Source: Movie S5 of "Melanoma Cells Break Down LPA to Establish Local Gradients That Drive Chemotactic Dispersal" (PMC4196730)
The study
The authors film cultured human melanoma cells in direct-viewing chambers, where two wells are joined by a bridge that lets molecules diffuse but not flow, and ask which signals affect how the cells move.

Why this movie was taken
To test the part played by lysophosphatidic acid (LPA), a lipid in serum, using Ki16425, a drug that stops LPA binding to its receptors 1 and 3. WM239A metastatic melanoma cells were spread evenly on coverslips. Two experiments are shown side by side: vehicle only (left panel) and 10 µM Ki16425 (right panel). In each, the well on the left holds medium without serum and the well on the right holds medium with 10% fetal bovine serum. The cells are unlabelled, in time-lapse transmitted light. Numbered coloured squares mark tracked cells and coloured lines their paths; colours only tell cells apart. The printed clock runs from 0 to 21 h. Scale bars 100 µm.

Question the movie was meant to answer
How do the cells move in a serum gradient, and does blocking LPA receptors change their direction, the distance they travel or their appearance?

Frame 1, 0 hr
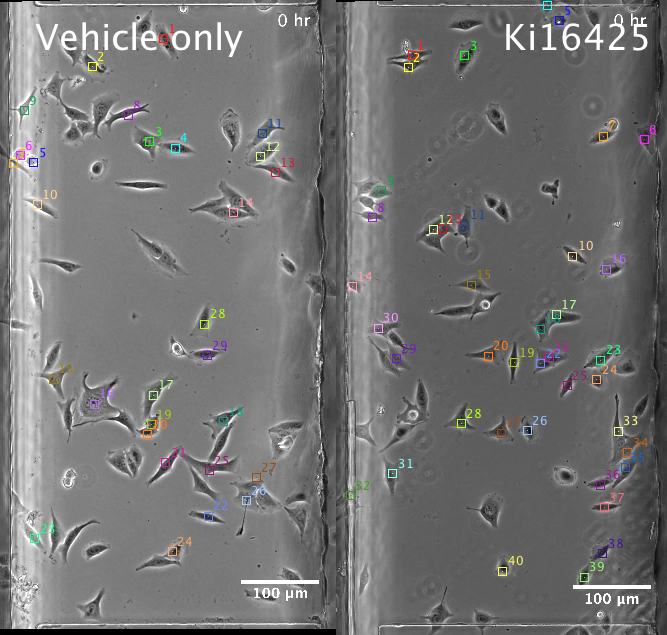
These are WM239A metastatic melanoma cells, crawling singly or in loose contact on a coverslip bridge between a serum-free well on the left and a 10% serum well on the right. Serum components diffuse across the bridge, so each cell should meet more attractant on its serum-facing side. Serum carries LPA, which in other cells acts through G-protein-coupled receptors: Gi signalling can favour Rac- and actin-driven protrusion at the front, while G12/13 and Rho drive actomyosin contraction toward the rear. A cell that reads a difference in receptor occupancy along its length can bias where it protrudes and so steer. Ki16425 stops LPA binding to receptors 1 and 3, so the comparison asks whether these cells need that signal for direction, for motility itself, or for their shape.

At 0 h the cells in both chambers are already attached and spread, mostly as spindles or small polygons with tapered processes, with a few rounded, refractile cells among them. Their long axes point many ways, with no obvious shared polarity toward serum, and they lie across the whole bridge. The two populations look broadly alike, so the drug has no clear effect on shape yet. No paths have accumulated, and the gradient is probably still forming.

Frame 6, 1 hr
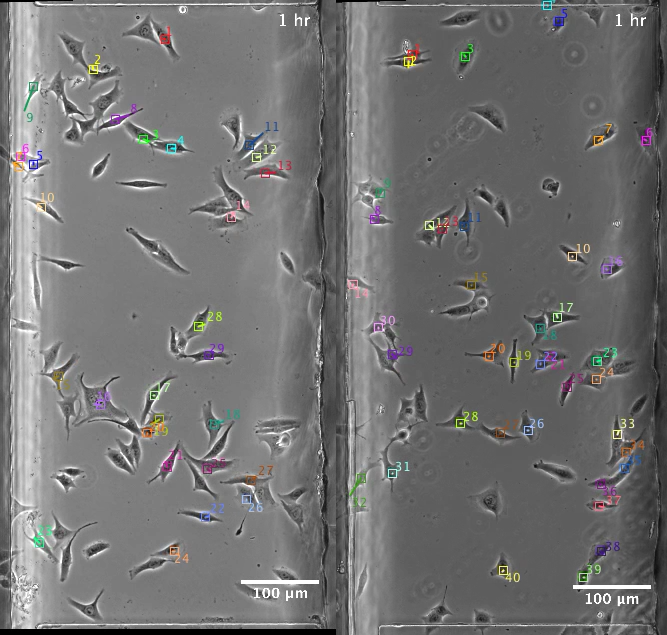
The cells in both chambers are already motile, but they are not yet moving together toward serum. In the vehicle chamber, cell 9 has crawled about 30 µm, mostly along the bridge edge. Cells 8, 11, 13 and 18 have shifted toward the serum-free side, while 10, 15, 16 and 19 edged toward serum. Protrusion therefore still seems to be set by each cell's own polarity and its neighbours, probably because the gradient is shallow or the cells have not yet responded to it.

With Ki16425, most tracked cells have barely moved: the median shift is about 3 µm, against about 6 µm in vehicle. Cell 32 still covered about 25 µm, so the drug has not abolished motility. The treated field therefore starts out slower, but one hour in one field cannot say whether the drug is the reason.

Cells also respread in both chambers: oval, refractile cells flattened into spindles. In vehicle, the rounded, cleft cell left of the tight pair now looks like two small spreading cells, probably daughters of a division already under way at 0 h.

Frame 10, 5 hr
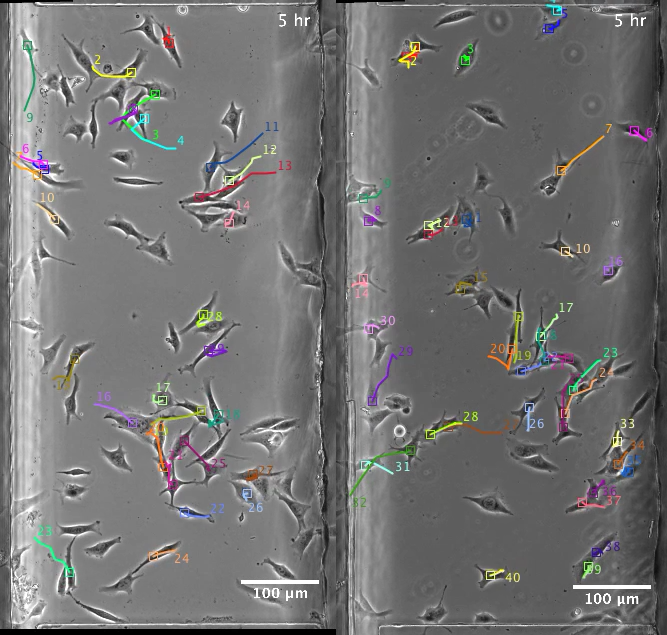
The cells in both chambers have moved from local shuffling to sustained crawling, but neither population shows a shared heading toward serum. In vehicle, cells 2, 5, 6, 10, 16, 19 and 23 move toward serum, mostly from the serum-free half, while 4, 11, 12, 13, 22, 24 and 25 go the other way; cell 13 is now roughly 110 µm from its start. The two groups nearly cancel, with a mean gain toward serum of only about 3 µm. Each cell seems able to keep a front for hours without agreeing with its neighbours on direction. Albumin-bound LPA should cross this bridge within about an hour, so slow diffusion alone is a weak explanation. The difference along each cell may still be too small to read, perhaps because receptors are saturated: WM239A cells facing high LPA start chemotaxis late in the same kind of chamber (PMC5665449).

With Ki16425, cells 7, 19, 27 and 32 travel tens of micrometres and stay spindle-shaped, while 3, 8, 11 and 16 hardly move. LPA receptors 1 and 3 therefore look dispensable for basic protrusion and traction. Twenty treated cells drift more than 8 µm away from serum and only five toward it, a small bias of unknown cause. Cell 27 runs into 28, and both then travel toward the serum-free side still touching, so following by contact fits better than repulsion.

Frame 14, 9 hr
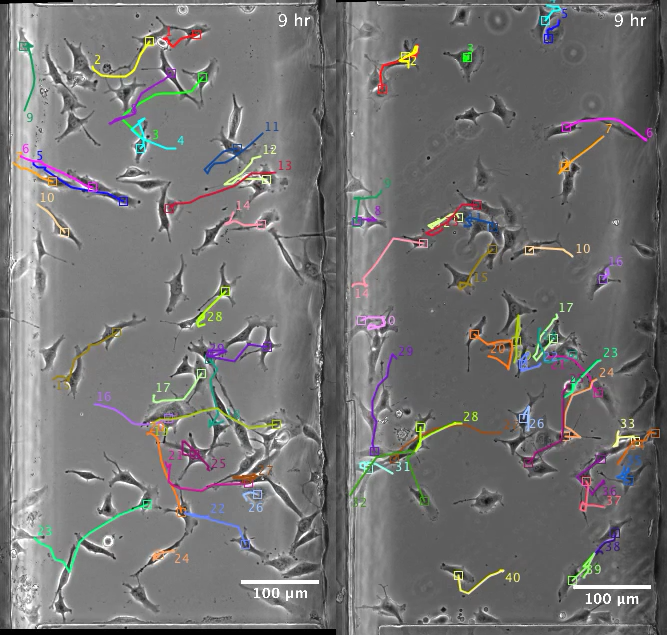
The untreated cells have begun to steer as a population: between 5 and 9 h most of the tracked movers in vehicle head toward serum. Cells 5 and 6 cross from the serum-free edge, with 5 covering about 100 µm, and 21, 22 and 23 also advance far. Cells 11 and 12, which had been crawling away, turn back, so the cue can redirect an established front. Cell 13 still goes the wrong way. Crowding alone would push cells outward from the middle, yet cells at the serum-free edge move in.

With Ki16425, cells keep extending processes and travelling, but in conflicting directions: 14 goes about 80 µm toward serum, 6 about as far away from it, and 10, 20 and 40 also move away. This suggests that LPA receptors 1 and/or 3 supply direction rather than the ability to crawl. The delayed bias is consistent with cells sharpening the gradient by degrading LPA, though LPA itself is not visible here.

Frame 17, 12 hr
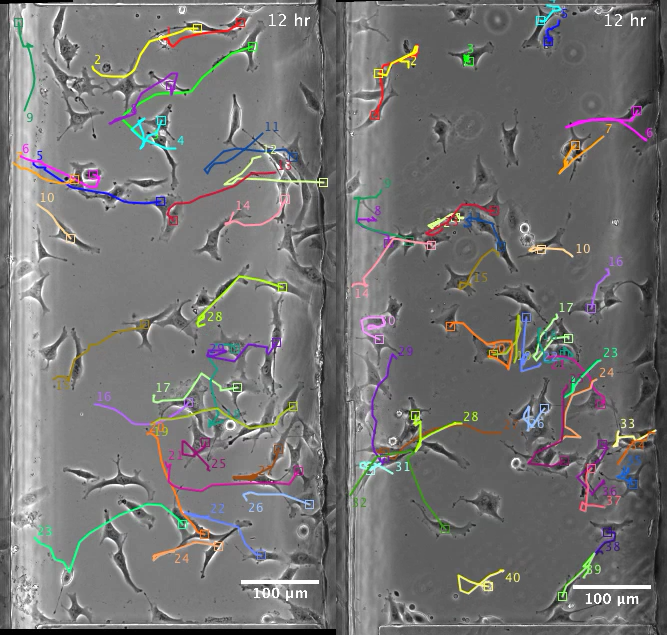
The untreated cells now crawl persistently toward serum, and the directional bias seen by 9 h has strengthened. Cells 1, 2, 3, 11, 12, 21, 26 and 28 each advance roughly 55-75 µm in 3 h, and 12 reaches the serum-side edge. Cell 13, which had held the wrong heading, stalls and turns. Fronts are thus probably being stabilised on the serum-facing side, as expected if cells clearing LPA keep the gradient steep. Crowding may push cells near the serum side, but it explains less well the continued advance of 5, 15 and 23 from the emptier side. Cell 6 pauses and contracts into a compact, bright-rimmed shape against its neighbour 7; no second cell appears, so contact with 7 is a likelier reason than division.

With Ki16425, cells remain spread and motile without a clear shared heading. Cell 6 reverses and travels about 90 µm toward serum and 40 also turns back, while 2 and 20 move away. Such reversals look like unguided repolarisation. The treated cells average about 11 µm/h against about 16 µm/h in vehicle, so cell 6 is not typical: the drug field shows lost steering and also slower crawling.

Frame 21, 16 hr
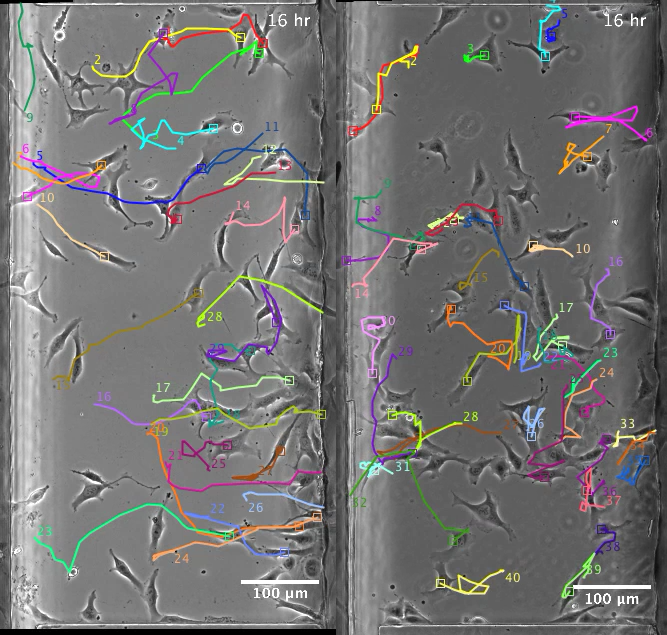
The untreated cells are now collecting along the serum side and thinning out of the ground just behind it. Cells 20 and 24 each crawl about 120 µm, roughly 30 µm/h, while 4, 15, 17 and 23 advance some 60-80 µm, and 12, 21, 26 and 28 have left over the serum-side edge. Cell cover next to the serum well is about twice its starting value, whereas the serum-free side has hardly changed, because several untracked cells stay there. Simple crowding is a weak explanation, since cells are moving from sparse ground into denser ground. Trailing cells 10 and 15 still gain, so the cue probably remains readable well behind the leaders, though LPA breakdown is still inferred. Guidance is not absolute: 13 stays stalled, and 6, after contracting against 7, parts from it and travels about 85 µm back, as if contact had reset its front.

With Ki16425, no such redistribution develops. Cell 6 reverses yet again, moving about 80 µm away from serum, and 8 and 40 also move away, while 11 and 16 drift toward it. The treated cells still stretch and crawl, but at about 10 µm/h against 16 µm/h in vehicle, so blocking LPA receptors 1 and 3 leaves polarity without a consistent compass and movement somewhat slower.

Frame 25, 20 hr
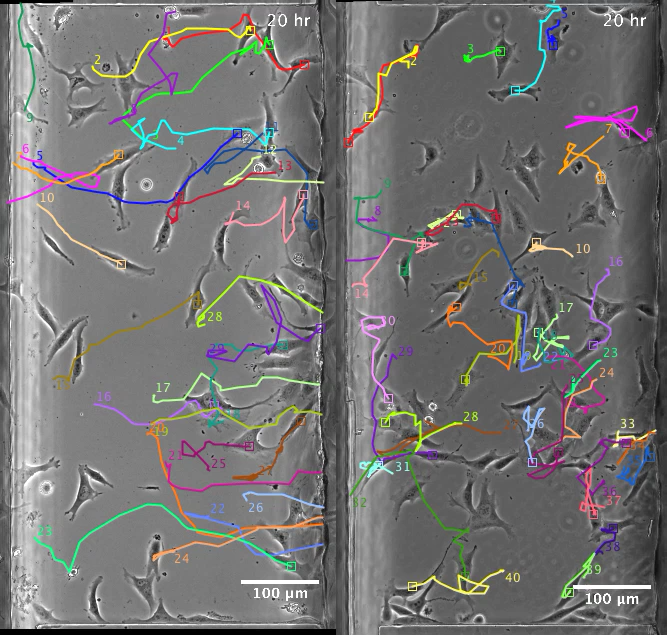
The untreated cells are still climbing toward serum, but the strongest movement now comes from the serum-facing half. Cell 23 crawls about 90 µm, cells 4 and 5 about 65-75 µm, cell 1 continues to the serum side, and 17, 19, 20, 22 and 24 leave over that edge. Behind them the pace drops: 7 and 10 gain only about 20-25 µm, 15 stalls, and 6 exits on the serum-free side. If cells are clearing LPA, the steep zone may have moved ahead of the stragglers, though differences between cells could also explain this. Several untracked cells remain in the serum-free half, spread but hardly displaced, so the response is not universal.

With Ki16425, cells still crawl and detach from neighbours, without a shared heading. Cell 6 reverses again, about 65 µm toward serum; 4 and 40 move away, and 32 runs along the bridge. Cell 7 has rounded into a small bright sphere stuck to the rear of a spread neighbour and is carried along by it, so its track no longer reports its own migration. Elsewhere protrusion and traction persist, so receptors 1 and/or 3 still look mainly like steering inputs.

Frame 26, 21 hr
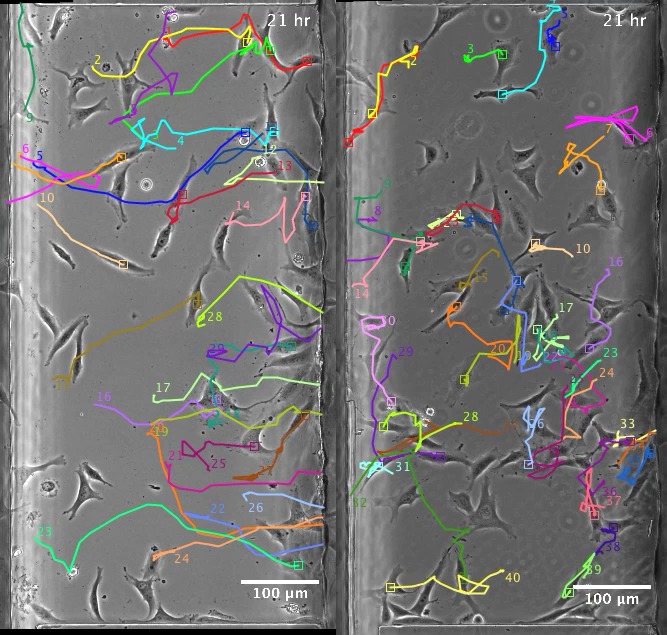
The untreated cells end the run still edging toward serum, with no reversal of the bias. Cells 5, 18 and 23 each gain about 10 µm, and 25 and 27 a little, while 7 and 10 at the rear barely advance. Cell 13, long misdirected, also inches toward serum. One hour is too short to call this a slowdown, and the fastest cells have already left the bridge.

With Ki16425, cell 40 crawls about 28 µm and cell 4 about 16 µm away from serum, and 29 moves some 10 µm toward it. Cell 7, still a small bright sphere, shifts only because the spread cell it is stuck to moves. Protrusion and spreading therefore persist in the others without a shared compass, consistent with LPA receptors 1 and/or 3 providing guidance. The compact tangles of many treated paths reflect both lost direction and slower crawling: over the whole run treated cells average about 10 µm/h along their paths, against about 13-14 µm/h in vehicle, and their net gain toward serum is close to zero. Self-generated LPA breakdown remains inferred.

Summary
These melanoma cells carry their own crawling machinery, and a serum cue tells it where to build the front. Blocking LPA receptors 1 and 3 appears to remove most of that steering and to slow crawling by about a third, without stopping it. At 0 h both populations are attached, spread and unaligned. By 5 h cells in both chambers crawl without a common heading toward serum, and untreated cells 11, 12 and 13 move away from it. Between 5 and 9 h the untreated population turns toward serum (23 of 29 tracked cells); 11 and 12 reverse, and by 12 h most are advancing. By 16-21 h many have reached or left the serum side, and cells 5 and 23 have crossed most of the bridge (net about 275 and 340 µm). Ki16425-treated cells keep extending processes and moving, but in conflicting directions to 21 h. The late bias fits cells breaking down LPA and so sharpening their own gradient, but the movie shows no LPA.

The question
The movie answers partly. On direction it is clear: untreated cells convert about half of their path into progress toward serum, treated cells on average none. At 5 h the difference has not yet emerged. On distance, treated cells move more slowly along their paths (about 10 against 13-14 µm/h) and make less net progress, yet cells 4 and 40 end well away from serum and 6 runs back and forth. The slower pace is already present in the first hour, so a difference between the two fields could contribute. On appearance, cells in both chambers stay spindle-shaped or branched and well spread, with no obvious drug effect. One field per condition, without a uniform-serum control in this movie, cannot separate the two receptors or tell lost LPA guidance from lost LPA stimulation of speed, and untracked cells lagged.

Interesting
First, the untreated cells steer only after 5 h, and cells 11-13 first go the wrong way. Cells may need to deplete attractant locally before a usable gradient exists: in the same cell line, high LPA delays chemotaxis, yet knocking down the LPA-degrading enzyme LPP3 did not prevent chemotaxis in an imposed serum gradient (PMC5665449). Crowding or slow receptor adaptation could also delay them. I am confident of the delay in this field, less of its cause. Lower the starting LPA, vary cell density, knock down LPP3 and substitute a poorly degraded LPA analogue, and see whether the delay changes.

Second, treated cell 6 reverses repeatedly along nearly one line (12, 16, 20 h). Its long axis may persist while front and rear swap, so lost guidance would leave the axis intact. The reversals are clear, but this is one cell. Image Rac and myosin reporters, and compare reversal rates in both chambers.

Third, some cells retrace others' routes: untreated 1 and 2, and 20 and 24; treated 1 and 2. Treated 27 and 28 also travel together in contact. Deposited matrix, contact or shared ancestry could explain this without LPA receptors 1 and 3. My confidence is low. Test path overlap against chance, then label matrix trails and lineages.

